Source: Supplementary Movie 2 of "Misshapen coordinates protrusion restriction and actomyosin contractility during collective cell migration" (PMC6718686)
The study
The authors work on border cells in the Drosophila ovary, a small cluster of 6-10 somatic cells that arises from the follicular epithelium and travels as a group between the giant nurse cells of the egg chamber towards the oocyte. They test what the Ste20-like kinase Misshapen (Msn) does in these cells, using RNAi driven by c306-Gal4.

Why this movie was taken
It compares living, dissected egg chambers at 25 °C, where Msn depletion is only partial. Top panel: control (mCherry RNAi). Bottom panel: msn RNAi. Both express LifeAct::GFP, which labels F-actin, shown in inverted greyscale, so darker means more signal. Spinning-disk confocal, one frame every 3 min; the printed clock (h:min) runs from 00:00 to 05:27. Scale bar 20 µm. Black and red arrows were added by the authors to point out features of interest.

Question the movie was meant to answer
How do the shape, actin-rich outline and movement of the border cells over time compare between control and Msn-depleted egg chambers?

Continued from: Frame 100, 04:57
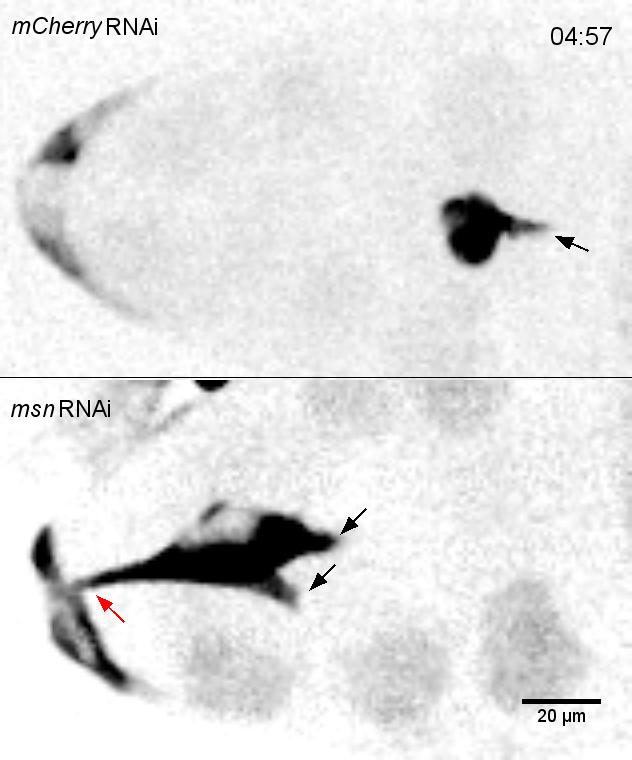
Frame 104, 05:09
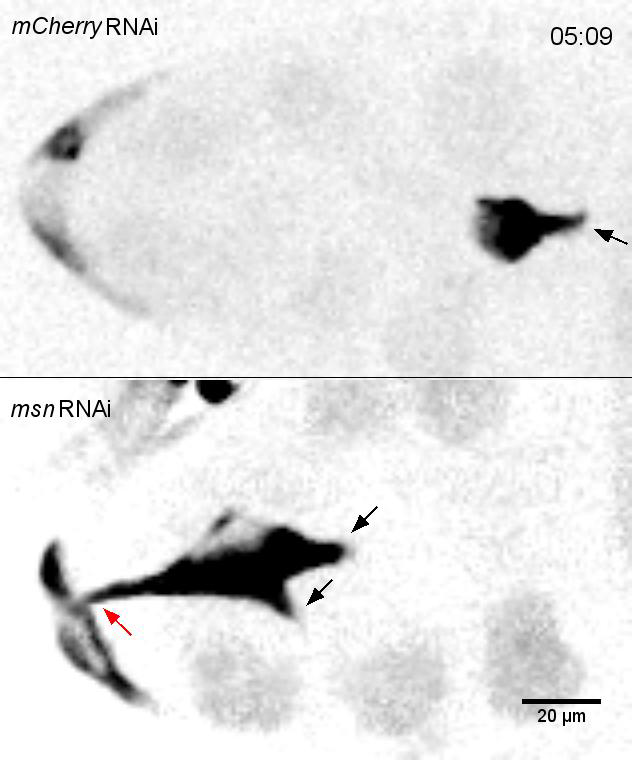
The control cluster keeps one leader and turns it into sustained travel, gaining about 8 µm in 12 min relative to the anterior epithelium. The process first thickens and lengthens by some 2–3 µm at 05:00 while the rear stays put. By 05:03 the rear has jumped about 4 µm, and front and rear then advance together. The body rounds into a teardrop by 05:06 and becomes angular again by 05:09 as the process broadens at its base. This again suggests grip before contraction, now without a competing protrusion.

The Msn-depleted group makes no measurable progress, since its leading tip and anterior edge shift equally with the egg chamber. The flank process frays at 05:03, then fills with actin into a dense spur. The streak on the pale cell sharpens and pokes outward at 05:03–05:06, where the authors mark it again, so my cortex reading looks less likely. The tapered tail stays joined to the epithelium (red arrow), so protrusion still works against an unreleased anchor.

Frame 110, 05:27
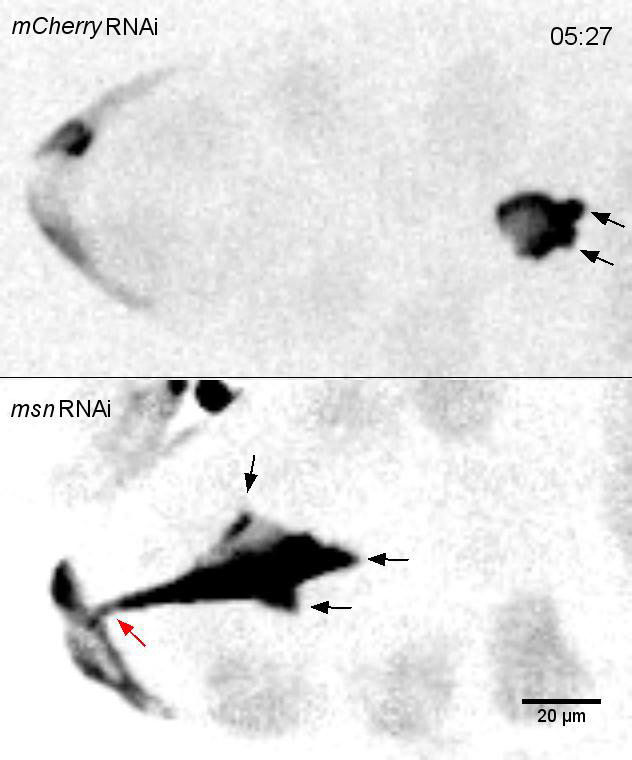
The control cluster ends its advance by reabsorbing its leader and rounding up. From 05:12 to 05:18 the process shortens into a cone, and by 05:24 two blunt bumps replace it. Relative to the anterior epithelium the rear gains about 3 µm while the front falls back about 2 µm, so this is mainly contraction and loss of the leader. Dense actin now rims a paler rear half, perhaps through cell turning or focus. The cluster finishes nearly 120 µm from the anterior edge.

The Msn-depleted group makes no measurable headway. Its leading wedge sharpens and the flank spur becomes blunter, while the pale cell's actin streak thickens and pokes outward, marked from 05:24; its persistence favours a genuine protrusion. The tail is still joined to the epithelium (red arrow) after more than five hours, so a brief delay no longer explains the defect. Partial Msn loss spares actin assembly and forward extension but impairs rear release, rounding and restraint of side protrusions. Weak contractility or altered adhesion remain likely causes, which LifeAct cannot separate.

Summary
Border cells advance when a leader protrusion grips the nurse cells, contraction brings up the rear, and the group releases its epithelial attachments; these mechanisms come from earlier work. The control cluster was clear of the epithelium by about 00:33 and crawled behind one leader until about 01:33. It then rounded up and nearly stalled from 02:00 to about 03:15. Later cycles of probing, leader choice and rear retraction carried it on, and its rear finished nearly 120 µm from the anterior edge. Msn-depleted cells also built actin-rich protrusions toward the oocyte, but several usually coexisted. Their front moved from about 30 to nearly 80 µm beyond the anterior edge, mostly by stretching, and gained nothing measurable after about 04:27. From 01:36 the authors mark a retained rear attachment, which narrowed into a tail that stayed joined to the epithelium, despite ambiguous gaps, through 05:27. In this chamber, partial Msn loss thus spares protrusion but impairs rear release and rounding, probably through reduced contractility or altered adhesion.

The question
Control cells are compact, with shape cycling between teardrop and round, none to three marked protrusions at a time, and a large net advance interrupted by a long near-stall (01:27, 02:36, 05:27). Msn-depleted cells form an elongated, angular group with one to six marked protrusions, persistent side ones among them, and a tethered tail (red arrows at 03:42, 04:48, 05:27). The movie answers clearly for shape and movement in these two egg chambers. It answers only partly for the actin outline: the control's dense rim shifts around the cluster, while the mutant's signal is too dense to resolve cortex from interior or one cell from another. One example per genotype gives no frequency, and LifeAct cannot identify the mechanism.

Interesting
First, the Msn-depleted front extends over 40 µm while the tail holds, so protrusion and detachment are separable. The tail may be a load-bearing adhesion; I am fairly confident of the tether, less of its tension. In the study's companion movies, one Msn-depleted cluster given active Rok drew its tether out thin, broke free of it by about 02:00 and travelled on while still making extra protrusions, whereas one given active Moesin mostly kept one or two protrusions but stayed tethered. That favours weak actomyosin contraction as the cause of failed release. Cutting the tail by laser while imaging E-cadherin and myosin would show whether it recoils and whether the freed group migrates.

Second, the control nearly stops after losing its leader, around 02:00–03:15, and brief forward protrusions at 02:45 and 02:51 do not restart it; later advances often follow a more lasting one. However, a short advance at 04:30–04:36 lacked a dominant leader. Leadership may set speed without being strictly required; confidence is moderate. Photoactivatable Rac during a stall would test this.

Third, a pale cell lies within the Msn-depleted group. Its outer apex is first marked at 04:33, and it carries an outward actin streak from 04:51. It may express Gal4 weakly, retain more Msn, or be a polar cell; confidence is low. Msn and polar-cell staining, with mosaic clones, could distinguish these.

